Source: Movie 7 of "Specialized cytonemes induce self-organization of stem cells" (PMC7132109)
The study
The authors culture mouse embryonic stem cells (ESCs) and examine how single cells use thin cellular protrusions to interact with sources of Wnt signals, such as trophoblast stem cells or Wnt-coated microbeads. They compare wild-type ESCs with lines in which individual Wnt pathway components are knocked out.

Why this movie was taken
It is one of a set showing the protrusions of single ESCs of different genotypes. This one is a knock-out for DVL2 (Dishevelled 2), a cytoplasmic protein of the Wnt pathway. Images are phase images from 3D hologram tomography, with no fluorescent marker; the cell appears dark on a light background. The dark spots inside the cell are not identified by the paper. Single panel, 133 frames; the printed clock (min:s) runs from 00:00 to 04:24, about 2 s per frame. Scale bar 20 µm.

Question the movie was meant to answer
What do the shape, edge and protrusions of an ESC without DVL2 look like, and how do they behave over time?

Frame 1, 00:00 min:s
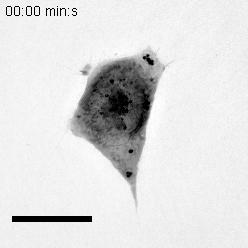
This is a single mouse embryonic stem cell crawling or probing on a substrate, with no neighbour in view. ESCs of this kind extend actin-driven protrusions, from broad thin lamellae to fine filopodia-like spikes, that can touch and hold a local Wnt source. Wnt binds Frizzled and LRP5/6 at the membrane, and Dishevelled proteins relay the signal, stabilising β-catenin; in breast cancer cells DVL2 also acts through Daam1 and RhoA, which control actin (PMC3360006). This cell lacks DVL2, though DVL1 and DVL3 may partly compensate, so the movie asks whether its edge and protrusions still form and move.

At the start the cell is spread and under tension: it stretches about 40 µm, with nearly straight or slightly concave sides strung between corners that are probably adhesion sites. One end tapers into a thin pointed process, which could be an extending protrusion or a retracting tail; a very faint filament seems to continue about 4 µm beyond its darker tip, probably thinner or out of focus. The opposite end carries a thin, pale lamella with a few short, fine spikes, a small ruffle-like patch sits on one shoulder, and a faint corner bulges at the side.

Contrast reports optical density and thickness. A faint arc on the taper side of the centre could be the edge of the nucleus, and a grey body about 3 µm wide near it a nucleolus; a wild-type ESC filmed the same way shows a clear oval nucleus with grey bodies of this kind. The darkest central material looks granular and probably lies above or below the nucleus. The compact dark granules in the lamella and near the taper could be lipid droplets, but are unidentified.

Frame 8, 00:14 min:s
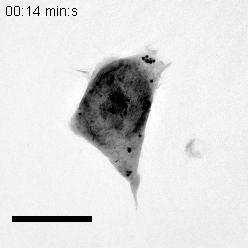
The cell keeps remodelling its edge within seconds while its overall stretched shape stays anchored, so loss of DVL2 has not abolished protrusive activity here. At the granule-bearing lamella, the fine spike at one corner broadens at its base into a pointed, web-like extension, and short hairs appear along the adjoining margin. This probably reflects branched actin filling in around a bundled filopodial core, although membrane drawn taut behind an attached tip would look similar. On the opposite shoulder, a small ruffle-like patch gives way by about 8 s to thin, straight spikes, either newly extended or left exposed as the patch flattened.

The tapered process holds its tip nearly in place while its neck swells into a small side bulge, suggesting local protrusion or cytoplasm pushed into it; there is still no clear extension or retraction. The clustered granules shuffle and spread slightly but stay within the lamella, so they are mobile yet probably confined by cytoskeleton or linked to one another.

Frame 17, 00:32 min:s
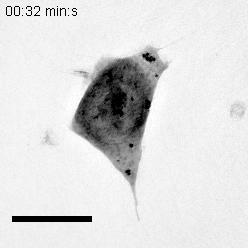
The cell shows longer thin processes at both ends, so without DVL2 it can still carry fine protrusions. The tapered process keeps its dark tip almost in place until about 00:24, while its neck bulge smooths away, then becomes slimmer and gains roughly 2-3 µm. This argues against a retracting tail, but it is weak evidence for growth: a very faint filament already continued about 4 µm beyond the dark tip from the start, so part of the gain is probably that filament thickening or coming into better view.

At the granule-bearing lamella, a short spike near the outer corner becomes a straight filament about 8 µm long within several seconds. That is probably too fast for actin polymerisation alone, so part of it may be an existing filopodium swinging into view. The neighbouring pointed web broadens into a blunter corner, consistent with branched actin filling in, and a small granule shifts about 2 µm toward it, perhaps with cytoplasm or along a cytoskeletal track.

The opposite shoulder widens its pale veil while its spikes shift and persist. A round body floating in the medium reaches the straight flank at about 00:22 and emerges on the far side by 00:30, so the cell neither captures it nor visibly reaches for it.

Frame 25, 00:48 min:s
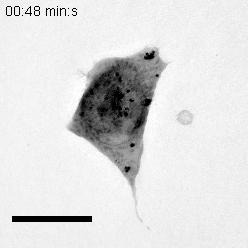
The cell bends and swings its thin filaments while fine spikes elsewhere shorten. The tapered process reaches about 3 µm farther in 16 s and curves near its end, as a thin, flexible protrusion would. Actin polymerisation may be extending it, but because a faint filament already lay beyond the dark tip, better visibility of that filament could account for part of the gain. The last stretch is nearly too faint to see, so the tip position is approximate. The flank above it bulges slightly, while the paired granules at its base shift almost 1 µm back toward the body, so this cargo is not carried out with the tip.

The long filament at the granule-bearing lamella does not simply retract: from about 00:36 to 00:46 it swings outward through roughly 60°, from lying low over the straight flank side to pointing almost directly away from the cell, and fades as it goes. In other cells, including mouse ESCs, filopodia sweep in this way as their actin core twists (PMC8960877); flow in the medium could also bend it. On the opposite shoulder, the veil advances to the spike bases as the spikes thin and shorten, probably lamellar actin filling in around them. Discrete granules become clearer over the nuclear region, through movement or a focal change.

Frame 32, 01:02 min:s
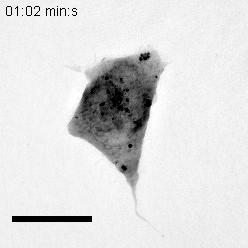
The cell keeps lengthening its tapered process and renews protrusion at the opposite shoulder, so without DVL2 it can still sustain growth at one site while restarting it at another. The process changes little until about 00:52, then its faint tip gains roughly 4 µm by 01:02. The outer part turns at a sharper kink while the inner shaft stays in line, suggesting a local attachment or a flexible filament swinging outward. That rate is fast for actin polymerisation alone, so straightening or drift into better view may contribute. A small bulge reappears at the neck, again without granules entering the shaft.

At the shoulder, the veil pushes out a pointed corner and its spikes reach about 3-4 µm farther, so their earlier shortening was temporary. The granule-bearing lamella rounds off as its cluster moves about 1 µm inward along the margin.

A round body in the medium, probably a vesicle or debris, drifts to the cell's flank; no protrusion visibly reaches for it, and attachment is unproven.

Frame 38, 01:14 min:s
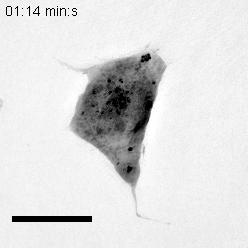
The cell's tapered process now swings more than it grows, which suggests that its inner shaft is held at the kink while the outer filament stays free. Between about 01:04 and 01:08 the outer part pivots roughly 25-30° toward the granule-bearing flank, then holds its new angle with little change in length, about 8-9 µm. This supports an attachment at the kink and makes drift into view a likelier contributor to the earlier fast gain. The pivot does not follow the drift of floating bodies, which travel from the straight flank toward the shoulder side, so bending within the filament is more likely than flow alone.

At the neck, the bulge merges into a fuller, blunter taper while nearby granules shift about 1 µm, one toward the process and the paired set toward the midline. Cytoplasm probably moves into the base, though no granule enters the shaft.

The opposite shoulder extends its main spike about 2-3 µm and thickens its base as the adjoining margin straightens, so outgrowth is concentrating there. The granule-bearing lamella absorbs its corner spike and raises short spikes beside a more compact cluster. The small round body reappears beyond the opposite side of the cell at about 01:10 and drifts away, so it passed over or under the cell without being captured.

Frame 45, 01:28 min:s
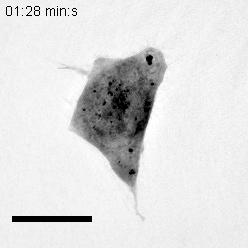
The cell sweeps its long outer filament through a wide arc while its activity elsewhere shifts from fine filaments to broad lamellae. At the tapered process, the inner shaft stays in place and a second bend forms about 2 µm beyond the kink. From 01:14 to 01:22 the filament beyond that bend swings roughly 135°, past straight outward and over to the shoulder side, where it still measures several micrometres; by 01:24 it is gone from view, leaving a 2-3 µm stub. So quick a loss after such a swing means that it most likely turned out of view rather than retracted. The sweep averages about 17° per second, far faster than the 0.4° per second mean for rotating filopodia in other cells (PMC8960877), so flow probably adds to any active bending: floating bodies had been drifting this way.

At the spiked shoulder, a pale flap appears beside the spike base around 01:20 and advances about 2 µm to a blunt corner. The granule-bearing lamella loses its short spikes and pushes out a rounded lobe from about 01:22, leaving the cluster farther behind the edge. Branched actin probably drives both, so without DVL2 the cell can still switch sites from spike to sheet within seconds. The shoulder spike persists beside its flap, now with a finely forked tip that may be two filaments. The neck bulge flattens as the paired granules move about 1 µm toward the process, still without entering it.

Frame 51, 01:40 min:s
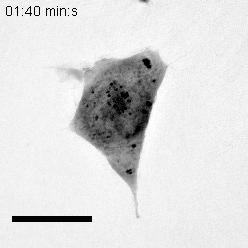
The cell turns its shoulder spike into a sheet, so without DVL2 it can still widen an existing filament into a broad protrusion. From about 01:30 pale membrane spreads around the spike base, and by 01:40 it forms a faint wedge about 6 µm long, with the thin tip still projecting beyond. Branched actin probably fills in along the bundled core. A dense, wavy crest appears from about 01:34 where the wedge meets the advancing shoulder, suggesting a ruffle or overlapping folds. Between the shoulder and the side corner, the taut margin carries a V-shaped pair of fine spikes about 2-3 µm long that all but disappears by 01:40, so even an edge under tension can form brief filaments.

The granule-bearing lobe, rounded at 01:28, flattens between two sharp corners as its cluster shifts about 1 µm inward, probably because its edge is now drawn between adhesions. A faint filament, perhaps 5 µm long, becomes visible at the outer corner by about 01:38; it may have grown or swung into view.

The tapered process straightens by 01:34 as its stub swings into line and appears to shorten slightly, weakening the case for a lasting attachment at the kink. Granules over the nuclear region resolve more sharply, through movement or focus.

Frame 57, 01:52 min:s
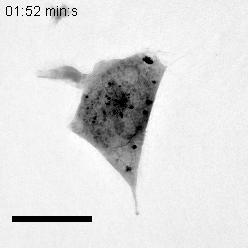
The cell concentrates its outgrowth at the shoulder, so without DVL2 it can turn a filament-led wedge into a substantial flattened arm. The wedge darkens and lengthens from about 6 µm to a blunt-ended arm roughly 11-12 µm long by 01:52, now slightly beyond the old spike's tip. Fine lines along its outer part suggest actin bundles within the sheet, with branched actin probably filling between them. A dense line edges it around 01:46, perhaps a fold, while the wavy crest at its base smooths away, as a ruffle flattening or feeding membrane forward would.

The tapered process shortens by about 1 µm while the paired granules at its base shift slightly toward the body, consistent with mild retraction. At the granule-bearing lamella, the cluster turns and moves about 1 µm toward the flattened edge, and faint filaments persist outside it.

The central dark mass keeps rearranging as discrete granules, as perinuclear organelles would. The arc toward the taper, faint since the start, is sharper here and curves up toward the dense streak along the straight flank; with the grey oval enclosed by it, it probably marks the edge of a large nucleus that the granules overlie.

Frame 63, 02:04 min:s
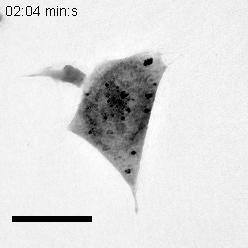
The cell extends the shoulder arm while thickening its middle, so without DVL2 one protrusion can lengthen at the tip as its sheet folds or ruffles behind. The tip advances fairly steadily by about 4 µm in 12 s and narrows from a blunt end to a fine point, making the arm roughly 15-16 µm long. Actin bundles probably drive this, although the rate is high and straightening could add to it.

At about 01:56 a thin flap lifts from the arm's outer margin, then rounds into a dense crest near the base by 02:04, as a ruffle folding back would. Only a pale strip separates this thick part from the body, probably very thin membrane; there is no evidence of severing.

The tapered process holds its length, while the granules at its base move about 0.5-1.5 µm toward it, reversing their recent shift and weakening the case for sustained retraction. Granules along the straight flank move in the opposite direction, suggesting separate transport rather than one bulk flow.

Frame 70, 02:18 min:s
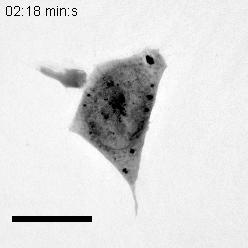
The cell now pulls the sheet of the shoulder arm back around its core filament: without DVL2, it can reverse a large protrusion within seconds. The thick part of the arm ends bluntly and turns up, about 12 µm from the body by 02:18, but a thin filament persists several micrometres beyond it throughout and tilts upward by about 20°. The earlier reach was therefore not lost; the membrane between is withdrawing along an actin bundle or retraction fibre. The arm's total optical signal stays near its peak until about 02:16, so at first material gathers into the rounding, dense base instead of leaving the arm. Actomyosin pull and folding of the sheet probably drive this.

At the granule-bearing lamella, the filaments outside the corner fade and the margin becomes denser, as a thickening or ruffling edge would, while its cluster rotates in place. The tapered process nearly holds its length.

The oval boundary around the granules can now be traced almost all the way round, extending the lower arc that was faintly visible from the start. This supports a nuclear envelope with the shuffling granules above or below it; a focal change probably sharpened it.

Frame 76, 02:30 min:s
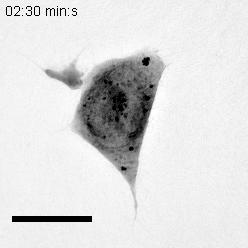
The cell keeps drawing in the bulk of the shoulder arm while its leading filament stays out, so without DVL2 a collapsing sheet can leave its filaments behind. The thick end recedes another 1-2 µm, and the filament beyond it, faint at 02:18, sharpens from about 02:26, tilts further upward to roughly 45° and measures about 7-8 µm. It has been traceable since the sheet began to withdraw, so it is the old actin core or a retraction fibre, not new growth. A second spike rises from the arm's dense base as a faint mound at about 02:22 and reaches about 6 µm by 02:30, a better candidate for new growth, although a fold narrowing into a spike also fits.

The side corner pulls in slightly and trails a faint thread, consistent with a retained adhesion. The lamellar cluster loosens into a lobed group, showing that it contains several granules.

The oval boundary persists, with its arc now traceable toward both ends, which strengthens its reading as the nuclear envelope. Dense material curves along its lower rim, probably perinuclear organelles.

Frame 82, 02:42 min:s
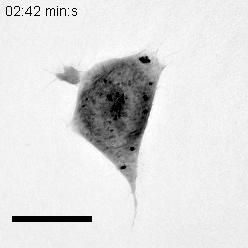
The cell gathers its shoulder arm into a compact pad while the leading filament sweeps around it, so without DVL2, loss of a sheet does not mean loss of filaments. The thick end recedes nearly 3 µm, steadily rather than in one snap, probably by actomyosin pull, and about 40% of the arm's optical signal goes with it. From 02:30 to 02:42 the long filament swings through roughly 90°, from pointing up and outward, through straight outward at about 02:35, to pointing down toward the side corner. Frame by frame it is one filament pivoting at the pad's tip, so its far end is no longer held by the substrate; twisting of its actin core or flow could drive it. The 6 µm spike on the base dwindles into several finer ones, so if newly grown it was short-lived.

At the granule-bearing lamella, the rounded lobe draws in and becomes concave between corners, exposing straight spikes up to about 4 µm long. Its cluster flattens along the edge, as if squeezed into less space. The tapered process gains about 2 µm at its bending tip.

Material along the oval's lower rim disperses or loses focus. The grey body about 3 µm wide inside the oval, present since the start, is probably a nucleolus.

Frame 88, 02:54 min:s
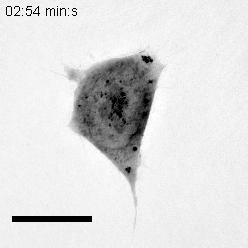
The cell is now emptying most of its shoulder arm: the pad's end draws in about 2 µm more and fades from dense to pale. Its total optical signal falls by about two-thirds in this interval, to roughly 15% of its peak around 02:10. Flattening alone would spread the signal without reducing it so far, so cytoplasm and membrane are probably draining back into the body, unless part of the pad has lifted out of the imaged depth. Fine filaments around it change direction repeatedly, and one outward filament, about 4-5 µm long, remains at 02:54. Without DVL2, then, filaments again outlast the sheet.

The tapered process gains another 1 µm and straightens, while a pale bulge about 1 µm deep appears on the straight flank above it from about 02:50, probably a small new lamella. Both granule groups near the taper shift toward that flank by 0.5-1.5 µm, as cytoplasm moving into the bulge could carry them. The paired set now shows three lobes, and the lamellar cluster resolves into separate round granules.

Inside the clearer oval, a second grey body shows beside the first, as it did faintly in early frames; both are probably nucleoli within the nucleus.

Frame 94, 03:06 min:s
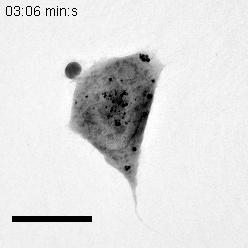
The cell reinflates the almost emptied pad into what is probably a bleb: pressurised cytoplasm swelling membrane that has lost its cortical support. The pad narrows to a knob by about 03:00 and is still an angular stub about 2 µm across at 03:02. It then becomes a smooth sphere of about 3 µm at 03:04 and 4 µm at 03:06, while its total optical signal more than triples in those 4 s. The material must have come from outside the stub, so this is refilling from the body rather than the old arm merely rounding up, unless pad material had left the imaged depth and returned. The smooth outline and the loss of visible spikes fit pressure-driven swelling better than actin-led protrusion, and expansion within seconds is typical of blebs in other cells, where it lasts about 10-30 s (PMC4632591). The sphere's connection to the cell is not clearly resolved.

The tapered process swings its outer filament about 40° toward the straight flank between 02:54 and 03:06, bending near the earlier kink and gaining perhaps 2 µm, so its shaft again looks held there. The small flank bulge flattens, while the opposite side of the taper bulges slightly, showing that these local protrusions are transient.

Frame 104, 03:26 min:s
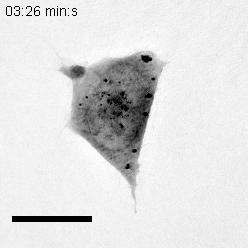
The cell is taking the bleb back in while rebuilding a protrusion beside it, so without DVL2 it can restart outgrowth where an arm has just collapsed. The sphere grows to about 4.5 µm across by 03:10 and stays smooth and dense until roughly 03:20. It then roughens and turns paler, flattening to about 4 µm deep by 03:26 and losing about a quarter of its optical signal. This fits an actin cortex reassembling under the membrane and myosin pulling it in; in other cells retraction usually takes 1-2 min (PMC4632591), so this one starts quickly. It also argues against a pinched-off remnant. From about 03:14 pale membrane spreads beneath the bleb and along the adjoining margin, and a wedge extends from its far side to nearly 4 µm by 03:26 with a fine spike alongside, probably branched actin around bundled filaments.

The tapered process loses its outer 5-6 µm from view between about 03:12 and 03:14, after turning still farther toward the straight flank, while the shaft stays in place up to the old kink. Retraction or a swing out of view could explain this; the turn favours the swing. Faint spikes emerge at the side corner from about 03:20, and a small bulge appears on the straight flank near the taper. The granule-bearing lamella rounds outward around its compact cluster.

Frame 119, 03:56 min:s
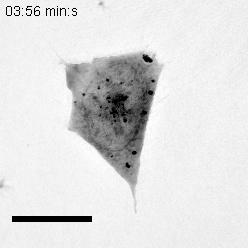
The cell merges the collapsed arm, bleb and new wedge into one broad lamella, so without DVL2 it can recycle a failed protrusion into a flat sheet. The bleb pales and loses its round outline by about 03:36, fitting the retraction I inferred. From 03:40 to 03:56 the remaining pad widens into a straight-edged corner, with its side margin about 6 µm long. The corner lies 1-2 µm closer to the body than the wedge's tip did, so the gain is in breadth. Branched actin probably fills the sheet while adhesions tension its edges; a thin spike still projects from the corner.

The side corner sends out a straight, faint filament about 5 µm long by about 03:40. The granule-bearing lobe flattens, exposing short spikes again, and at its free corner a dense knob 1 µm or so across appears by 03:44 and shrinks after about 03:52; it could be a small ruffle, a tiny bleb or a particle briefly held, since fragments were drifting past just before. Faint filaments appear beside the straight flank by 03:56. The tapered process holds its length and its flank bulge smooths away, but the lost outer filament does not return. The oval nuclear boundary stays traceable as the overlying granules gather more densely, through movement or focus.

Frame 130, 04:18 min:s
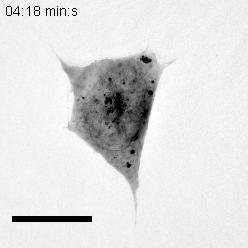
The cell is sending out thin protrusions from three corners almost together, so without DVL2 it can still renew fine outgrowth after more than four minutes of remodelling. The shoulder corner starts to push out by about 04:08 as a small blunt nub, then sharpens by 04:18 into a tapered arm about 5 µm long, tipped by a faint filament of roughly 4 µm. Its flanks become concave, as membrane drawn taut along an actin-bundled core would. The broad lamella was therefore brief, and this site has returned to spike-led growth.

After 04:14 the granule-bearing lamella's outer corner raises a webbed spike 3-4 µm long, and the tapered process gains 2-3 µm at its faint tip. Such quick gains may include filaments settling into view. No granules enter any of them.

The filaments beside the straight flank fade. Along the nuclear boundary nearest that flank, a dense crescent thickens, probably perinuclear organelles gathering or a focal change.

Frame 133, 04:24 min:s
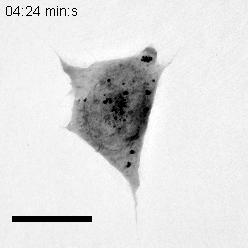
The cell switches its granule-bearing lamella from a spiked edge to a rounded bulge, so without DVL2 it is still remodelling its edge as the movie ends. A thin arch with small dense crests forms along the margin at 04:20-04:22; by 04:24 a smooth, dense dome about 3.5 µm wide stands 1-2 µm beyond the old margin and has taken in the short spikes. The speed and roundness suggest a bleb, but the crests that precede it also fit a ruffle curling up, and one final frame cannot decide. The cluster stays behind it, its granules spread into rows.

Nearby, the webbed spike slims to a filament about 6 µm long and pivots away from the straight flank, with its web drawing back. The tapered process shows a very faint extra 3-4 µm of tip from 04:22, too quick to count confidently as growth. The shoulder arm slightly shortens and its filament fades, so its renewed outgrowth has paused, while a small tuft of spikes appears on the concave margin between shoulder and side corner. This one cell therefore keeps forming filaments, sheets and probably blebs without DVL2; whether their rates differ from wild type needs comparison.

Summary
An ESC explores its surroundings by polymerising actin into filaments and sheets, while adhesions and myosin probably hold or pull back the rest. Without a marker, these mechanisms are inferred from shape and speed. This DVL2-knockout cell stays anchored and stretched for 4 min 24 s while its edge changes within seconds. Its tapered process carries a flexible outer filament that is barely visible at the start, becomes clear and longer from about 00:24, sweeps roughly 135° around a bend (01:14-01:22), leaves view and later shows again. The opposite shoulder changes most: spikes fill in to a sheet (01:20-01:52), which extends into an arm about 15-16 µm long by 02:04. The sheet then withdraws around a persistent filament, which pivots about 90° (02:30-02:42), and the arm nearly empties by 02:54. From 03:02 to 03:10 the remaining stub refills into a probable bleb about 4.5 µm across. The cell takes this back in from about 03:20, spreads a broad lamella (03:56) and grows a new pointed arm (04:18). The granule-bearing lamella alternates between spikes and lobes, ending with a dense dome. Granules shift locally but do not enter the thin filaments.

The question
An ESC without DVL2 can be well spread and polygonal, with taut sides, pale lamellae and thin protrusions at its corners (00:00, 04:24). Its protrusions are dynamic: filaments extend, swing and disappear, sheets form around spikes (01:14 to 02:04), and a large arm collapses and is replaced (02:04, 03:06, 04:24). DVL2 is therefore not strictly required for protrusion in this cell, although DVL1 or DVL3 may compensate, as they partly do in mouse development (PMC2576453). The companion wild-type cell also keeps thin end processes and turns a spike into a sheet, and the companion β-catenin-knockout cell also has arms that swell and round up, so neither behaviour is special to DVL2 loss. The movie answers the descriptive question clearly for one cell, but only partly for the genotype. One cell per line cannot show altered number, length or speed; population counts can, and for other pathway knockouts they show shorter protrusions in LRP6 and β-catenin mutants (PMC8177892). With no Wnt source, the movie cannot test Wnt capture or response; two floating bodies passed the cell without being held.

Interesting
First, the shoulder repeats outgrowth after collapse, from spike to arm to probable bleb to lamella to arm. The arm's optical signal falls to about 15% of its peak by 02:54, then more than triples within 4 s (03:02-03:06), so the bleb is probably filled from the body through a weakened cortex instead of being the old arm rounding up. I am confident of the sequence, less so of the cause; imaging F-actin, membrane and a Rac reporter in full volume, with Arp2/3 or myosin inhibition, would test this.

Second, several filaments sweep like levers about a fixed base or bend: one on the granule-bearing lamella (00:36-00:46), the tapered process (01:14-01:22, 02:54-03:06) and the core of the collapsed arm (02:30-02:42). This lets one filament probe more space without growing. Filopodia of mouse ESCs and other cells rotate as their actin core twists, at a mean of 0.4° per second (PMC8960877); up to about 17° per second here suggests that flow or elastic bending also contributes. The swings are clear, their cause is not; tracer beads to map flow, volumetric imaging and myosin V or X depletion would separate these.

Third, the dense granule cluster stays in one lamella while the edge beside it remodels, and may be tethered lipid droplets. The companion wild-type cell keeps a similar cluster beside one process, so this is probably not caused by DVL2 loss. Its retention is clear, its identity uncertain; lipid dye and microtubule depolymerisation would help.

